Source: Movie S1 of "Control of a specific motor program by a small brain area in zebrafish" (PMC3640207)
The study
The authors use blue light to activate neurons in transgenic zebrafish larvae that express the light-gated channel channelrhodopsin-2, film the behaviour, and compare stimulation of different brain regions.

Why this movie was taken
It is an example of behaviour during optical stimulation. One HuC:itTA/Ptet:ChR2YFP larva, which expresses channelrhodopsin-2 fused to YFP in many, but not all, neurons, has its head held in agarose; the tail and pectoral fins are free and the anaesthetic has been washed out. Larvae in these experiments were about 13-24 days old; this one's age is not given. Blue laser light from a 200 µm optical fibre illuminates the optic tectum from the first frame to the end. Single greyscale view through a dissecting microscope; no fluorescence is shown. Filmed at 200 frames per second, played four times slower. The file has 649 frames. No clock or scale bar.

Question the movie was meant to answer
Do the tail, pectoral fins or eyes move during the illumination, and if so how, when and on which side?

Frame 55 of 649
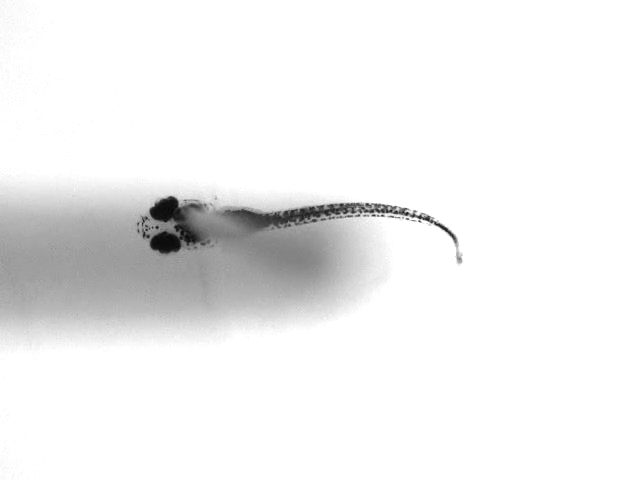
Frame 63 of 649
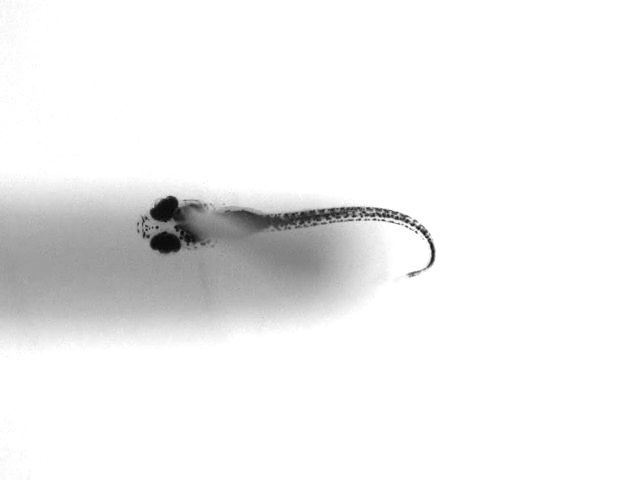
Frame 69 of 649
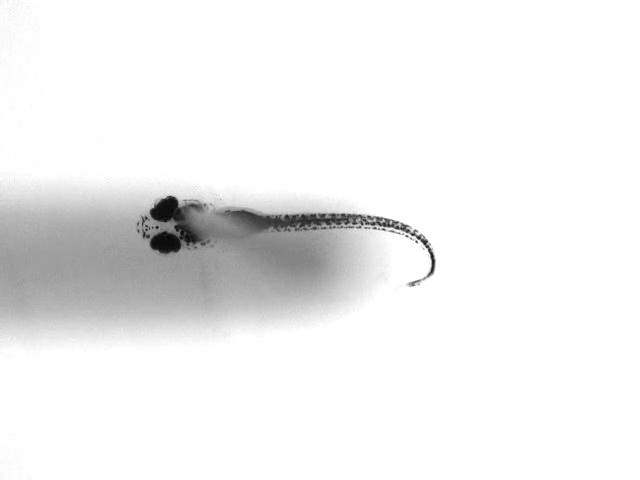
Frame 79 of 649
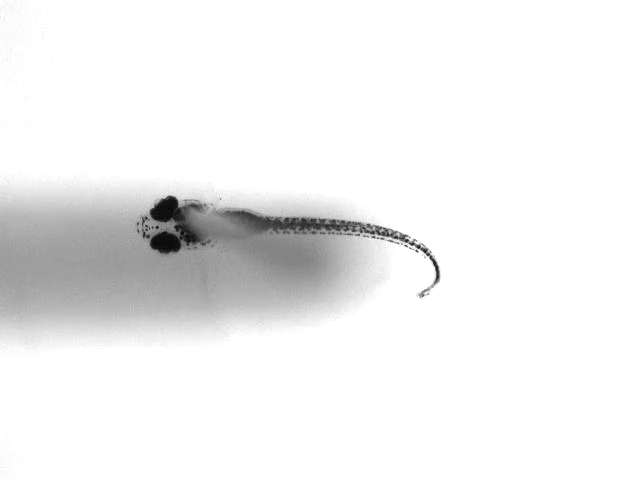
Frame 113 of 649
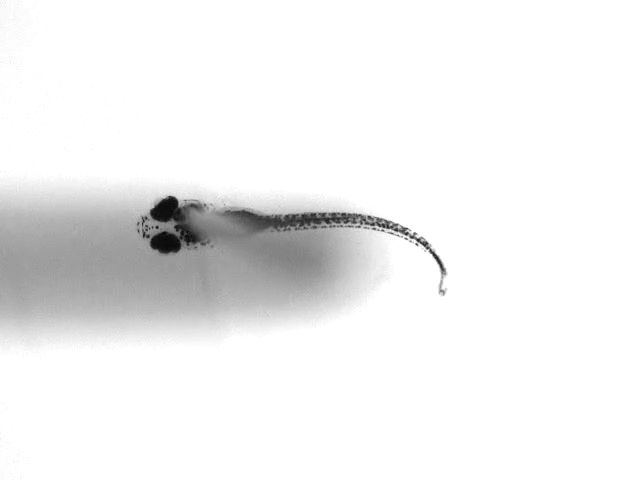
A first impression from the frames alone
Repeated tail bends to one side at about 20 Hz with no full counterstroke. The tail hooks left about a dozen times. Even when most open (frames 204, 223, 247, 278, 319) it stays left of the trunk line. Ordinary swimming alternates sides through commissural inhibition. Here one side cycles at swim-like frequency while the other shows no clear turn. As inference, either the left half of the spinal rhythm generator can run almost alone under asymmetric descending drive, or right bursts occur but are masked by a left bias. This resembles a J-turn, but the series is long, probably because the held head never completes the turn and visual or vestibular feedback does not end it.

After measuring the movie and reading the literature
Light-driven tail beats stay on one side
While blue light shines on its midbrain, the held fish flicks its tail to one side thirteen times at roughly 20 beats per second without the tail tip swinging across to the other side, which is the one-sided hunting turn that the authors themselves measured and reported.

First, what cannot be tested: the movie shows movement, not muscle or nerve activity, in one fish and one episode, and the paper has no second movie. Whether the right side of the spinal cord is active during these tail beats cannot be decided here.

A larval zebrafish turning toward prey uses a J-turn: instead of sweeping the tail left and right as in swimming, it flicks the tail end repeatedly to one side. The observation matches this and is real. I tracked the tail midline in all 325 distinct frames. After about 110 ms of light the tail hooks to the left, if the view is dorsal and unmirrored. Thirteen of 13 peaks are to the left, at a median interval of 47.5 ms. In 139 of 139 frames the tip stays left of its starting line. One thing qualifies this: in 3 of 12 troughs the very end of the tail is briefly curved right, once reaching 4 degrees right of the starting angle, while the trunk is bending left. Also, the beats are irregular, so the spectrum has no clean 20 Hz peak.

Is it a one-sided rhythm or a normal rhythm shifted left? The evidence is split. The beat is more skewed than a simulated symmetric beat on a bias, and in long gaps the tail only drifts back. But it is less skewed than simulated left pulses alone, the tail opens fast in 11 of 12 beats, and opens faster than it closed in 2 of 12. Recoil, water drag or right muscle could each explain the opening.

The source paper answers the main question. The movie is its example of an evoked J-turn. The authors define the behaviour as repeated one-sided bends, report an asymmetry of 0.88 against 0.12 for swimming in 138 trials, and plot the same kind of trace. They also ran the suggested test: light on one side bends the tail to the opposite side.

The idea that the series is long because the head is held is disfavoured here: durations were similar in free and held fish, and this episode, about 715 ms, is shorter than the fibre-stimulation average of 1115 ms. Another group did find longer bouts in restrained larvae.

The mechanistic ideas are in print too: a symmetric beat plus a one-sided bend, and asymmetric hindbrain activity specific to J-turns. The finding is sound, ordinary and already reported.

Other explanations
1. Alternating rhythm plus left bias, right bursts masked (about 50% at spinal level). For: opening reaches 1.0-2.0 deg/ms in 11 of 12 beats, the weak last one excepted, and exceeds the closing speed in 2 of 12; 3 of 12 troughs show distal right curvature; PMC3650304 models prey-capture swims this way, and PMC7618495 treats contralateral motoneurons as active in alternate half-beats. Against: skewed waveform, quiet gaps. Elastic recoil and water drag could give the same movement without right muscle; not separable here. 
2. Left half of the spinal rhythm generator running almost alone: allowed, not shown. About 10%. 
3. Long series because the held head never ends the turn: disfavoured for this preparation. Similar duration free (1038 ms) and head-fixed (819 ms); this episode about 715 ms, below the 1115 ms fibre mean. Partly for it: evoked J-turns outlast natural ones, and PMC3650304 found longer bouts in restrained larvae and suggested missing feedback. 
4. Struggle or C-bend: disfavoured; 13 one-sided caudal beats. 
5. Artefact (repeats, drift, tracking): excluded; eye centroids shift under 0.6 px.

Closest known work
PMC3640207 (source, opened): the same finding, quantified; nothing of the observation is left as new. PMC3650304 (opened): nearest on mechanism; prey-capture swims as a symmetric ~30 Hz beat with a superimposed asymmetric tonic bend, and missing feedback as a reason for longer bouts in restrained larvae. It differs in using visual prey rather than tectal light. PMC3281131 (opened, passages): natural J-turns bend the distal tail in one direction only. PMC6783268 (opened, passages): pretectal optogenetics evokes J-turn-like bouts, and it revisits the anterior-ventral tectum. PMC7618495 (opened, passages): J-turns have their own asymmetric reticulospinal activity, ipsilateral to the turn. PMC3752323 (opened, passages): neurons that bias a symmetric undulation into a turn, chiefly in the first cycle. PMC7029186 (opened, passages): strychnine and tail-beat rhythm. PMC5705556 and PMC5990913 (search result only): debate on rhythm in split lamprey cord. Left open, in the few searches made: whether right motor neurons are silent in a J-turn.

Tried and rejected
First tracker failed because the start window missed the tail; fixed in a check. Spectrum of tip displacement gave 4.7 and 9.4 Hz, not 20 Hz. Comparing opening speed with the terminal relaxation (time constant 0.24-0.27 s) cannot separate recoil from right muscle. Propagation from the most rostral point failed in 5 of 13 beats. Waveform controls are simple simulations without tail mechanics. My earlier 55% for a mainly left-sided rhythm is lowered to about 50%. Pectoral fins were not measured; eye rotation was not analysed beyond a rough ellipse angle.

